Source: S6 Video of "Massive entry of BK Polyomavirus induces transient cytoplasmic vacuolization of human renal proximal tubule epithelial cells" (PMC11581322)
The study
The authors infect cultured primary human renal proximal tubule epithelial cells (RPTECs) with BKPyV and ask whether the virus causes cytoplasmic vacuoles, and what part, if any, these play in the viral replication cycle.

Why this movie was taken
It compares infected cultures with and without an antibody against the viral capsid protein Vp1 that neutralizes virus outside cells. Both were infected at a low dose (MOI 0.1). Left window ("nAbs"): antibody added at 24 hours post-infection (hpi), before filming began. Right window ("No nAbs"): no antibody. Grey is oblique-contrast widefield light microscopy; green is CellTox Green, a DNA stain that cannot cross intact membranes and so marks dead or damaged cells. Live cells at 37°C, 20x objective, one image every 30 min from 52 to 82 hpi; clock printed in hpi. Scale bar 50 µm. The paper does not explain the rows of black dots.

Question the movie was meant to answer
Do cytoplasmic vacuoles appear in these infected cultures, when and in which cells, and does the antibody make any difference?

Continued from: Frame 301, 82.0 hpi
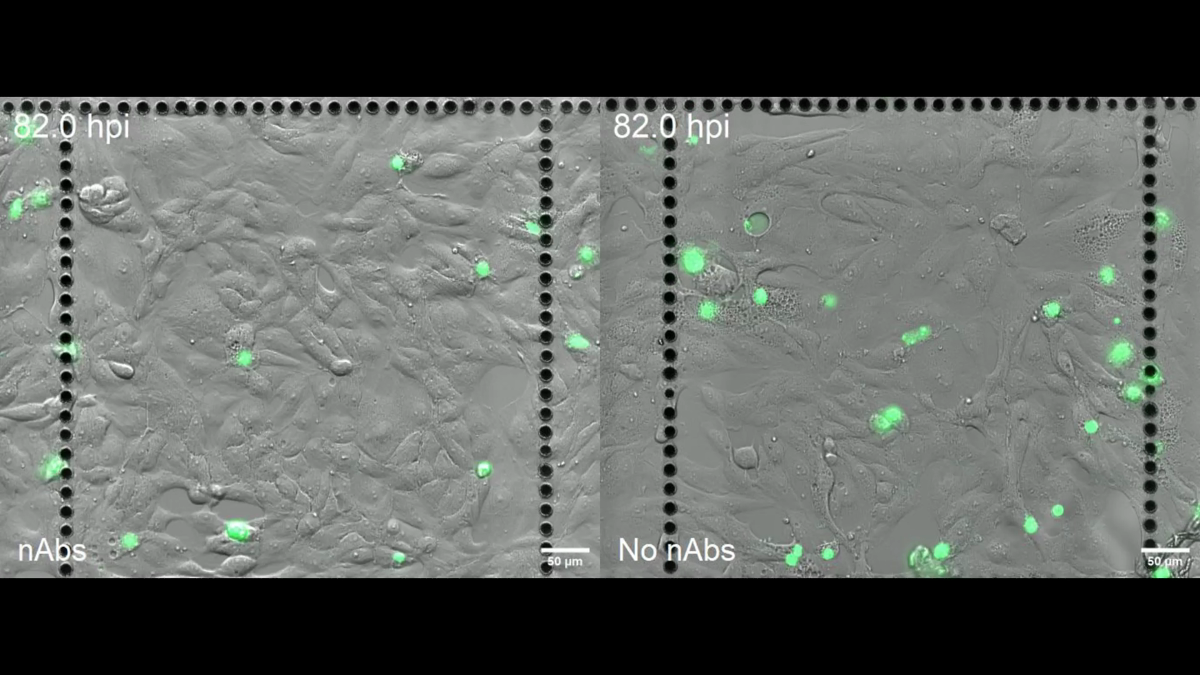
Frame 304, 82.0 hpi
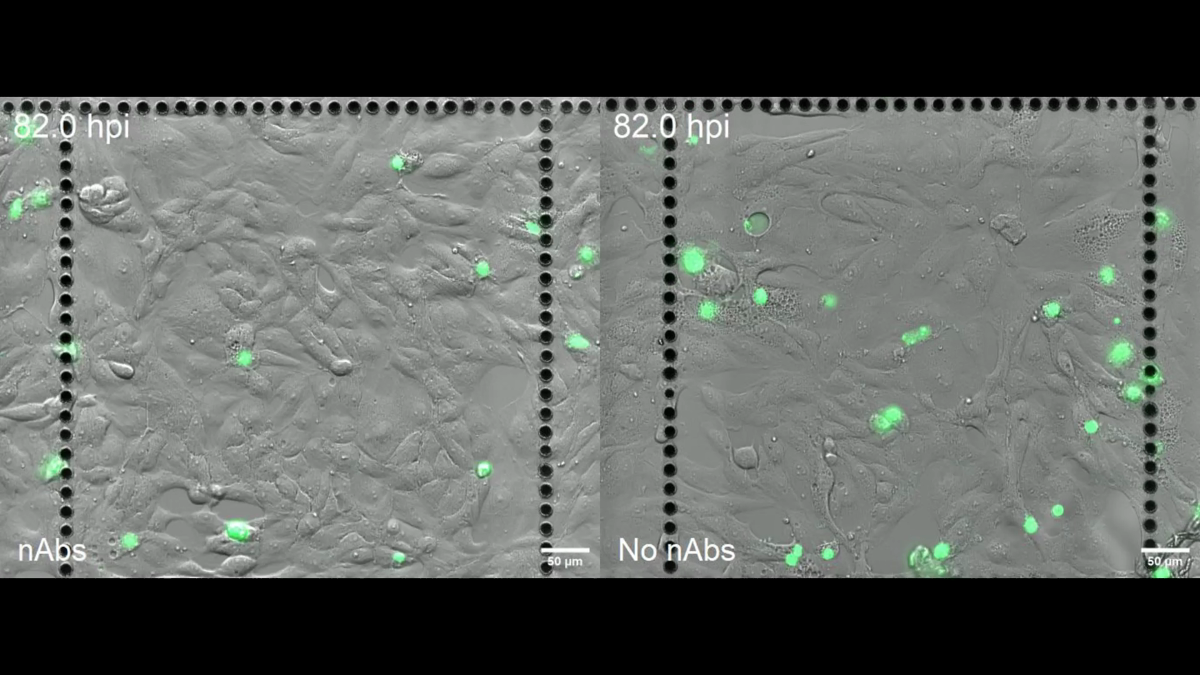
No biological time passes here: the clock still reads 82.0 hpi and every cell in both cultures is unchanged, so the movie is holding its last image. This stillness says nothing about whether death or vacuolation has stopped.

The held image does show how the vacuolated cells are arranged without antibody. By the upper right dot row, foamy cytoplasm lies on both sides of one CellTox-filled nucleus, and the patch inside the row belongs to a cell that is still flat and spread. More foam lies beyond the row lower down, near other dead cells. Foam flanking a corpse is what virus released locally onto its neighbours would produce, probably by swelling their endosomes or lysosomes, but shared uptake of debris would look similar. With antibody, corpses are also present but have at most one small vacuolated neighbour or a few round vacuoles beside them, so a dead neighbour alone does not seem enough to cause broad vacuolation.

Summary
BKPyV replicates in the nuclei of proximal tubule cells and, from other work, escapes largely as they die, about when filming starts. At 52 hpi both monolayers were mostly intact, without large vacuoles. Deaths then accumulated in both cultures, reaching about 16 CellTox-filled bodies with antibody and 24 without by 82.0. Some cells fragmented or blebbed for hours before admitting dye (with antibody, about 55.0–57.5; without, 77.0–80.0). Others leaked abruptly from flat or retracting bodies with large nuclei, suggesting lysis (with antibody, 62.5–63.5; without, 78.0–79.0). These were probably mostly first-round infections, beyond the antibody's reach, though no marker identifies infected cells.

Without antibody, sharp vesicles appeared beside a corpse by 56.5 and were crowded by 58.0–59.5. By 60.5–61.0 foam filled a flat cell touching another corpse. That cell showed its own dye-free nucleus around 62.5, so it was a living neighbour, and foam persisted at its site to 82.0. More patches followed near other corpses, the last by 79.0–82.0, within about an hour of a nearby death. Virus from dying cells probably swells neighbours' endosomes or lysosomes. Meanwhile survivors migrated, closed gaps and probably divided.

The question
Vacuoles do appear without antibody: first from 56.5 hpi, unmistakably in a living cell by 60.5–61.0, in more patches by 70.0 and 79.0, and still at 82.0. They occupy a minority of cells, mostly beside dead ones. Several belong to living, spread cells; near some corpses, ownership is uncertain. With antibody there was no broad, lasting foam despite many deaths, but vacuolation was not abolished: round vesicles lay by a lower-left corpse from 71.0, and a dye-free cell beside a corpse held vacuoles from 77.0 to 82.0. The study's other movies point the same way. Uninfected cultures showed no foam beside their few corpses in the frames examined, low-dose infection without antibody again showed it beside corpses, and at very high dose vesicles were present by 3 hpi and large by 9–17.5 hpi, before progeny could be made. The movie therefore answers timing and antibody effect fairly clearly, but which cells only partly. It supports extracellular virus as the trigger, as for SV40 (PMC4807364), but shows one field per condition, no infection marker and no vacuole contents, and does not establish a role in replication.

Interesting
1. Lysis and vacuolation look separable: several cells leaked without prior foam, while foamy cells stayed sealed for hours. Vacuoles may mark heavy virus uptake rather than approaching death. Fairly sure of the separation, less of its cause. In SV40 work, wild-type BK pseudovirus failed to vacuolate monkey cells (PMC4807364), so cell type or ganglioside may matter. Test by tracking cells with live T-antigen and endolysosomal reporters, and by adding purified virions or virus-like particles to uninfected cells.

2. Death took at least two routes. A nucleus leaked while whole at 78.5, whereas a cell with a very large, mottled nucleus retracted, swelled and blebbed for about three hours before leaking at 80.0. A large nucleus suggests infection, so infected cells may die both ways rather than blebbing marking bystanders. The orders are clear, the link to infection a guess. Test with caspase reporters and inhibitors, then Vp1 staining of the same cells.

3. Limited vacuolation beside corpses persisted despite antibody. Shielding inside extracellular vesicles is an unlikely explanation, because vesicle-borne and naked BKPyV were equally sensitive to neutralization, which acted after endocytosis (PMC7158717). Antibody-coated virus might therefore still bind and be taken up, or very high local release might exceed the antibody; debris remains possible. Low confidence. Test with higher antibody doses, antibodies that block attachment, uninfected corpses, and Vp1 immunostaining with electron microscopy.

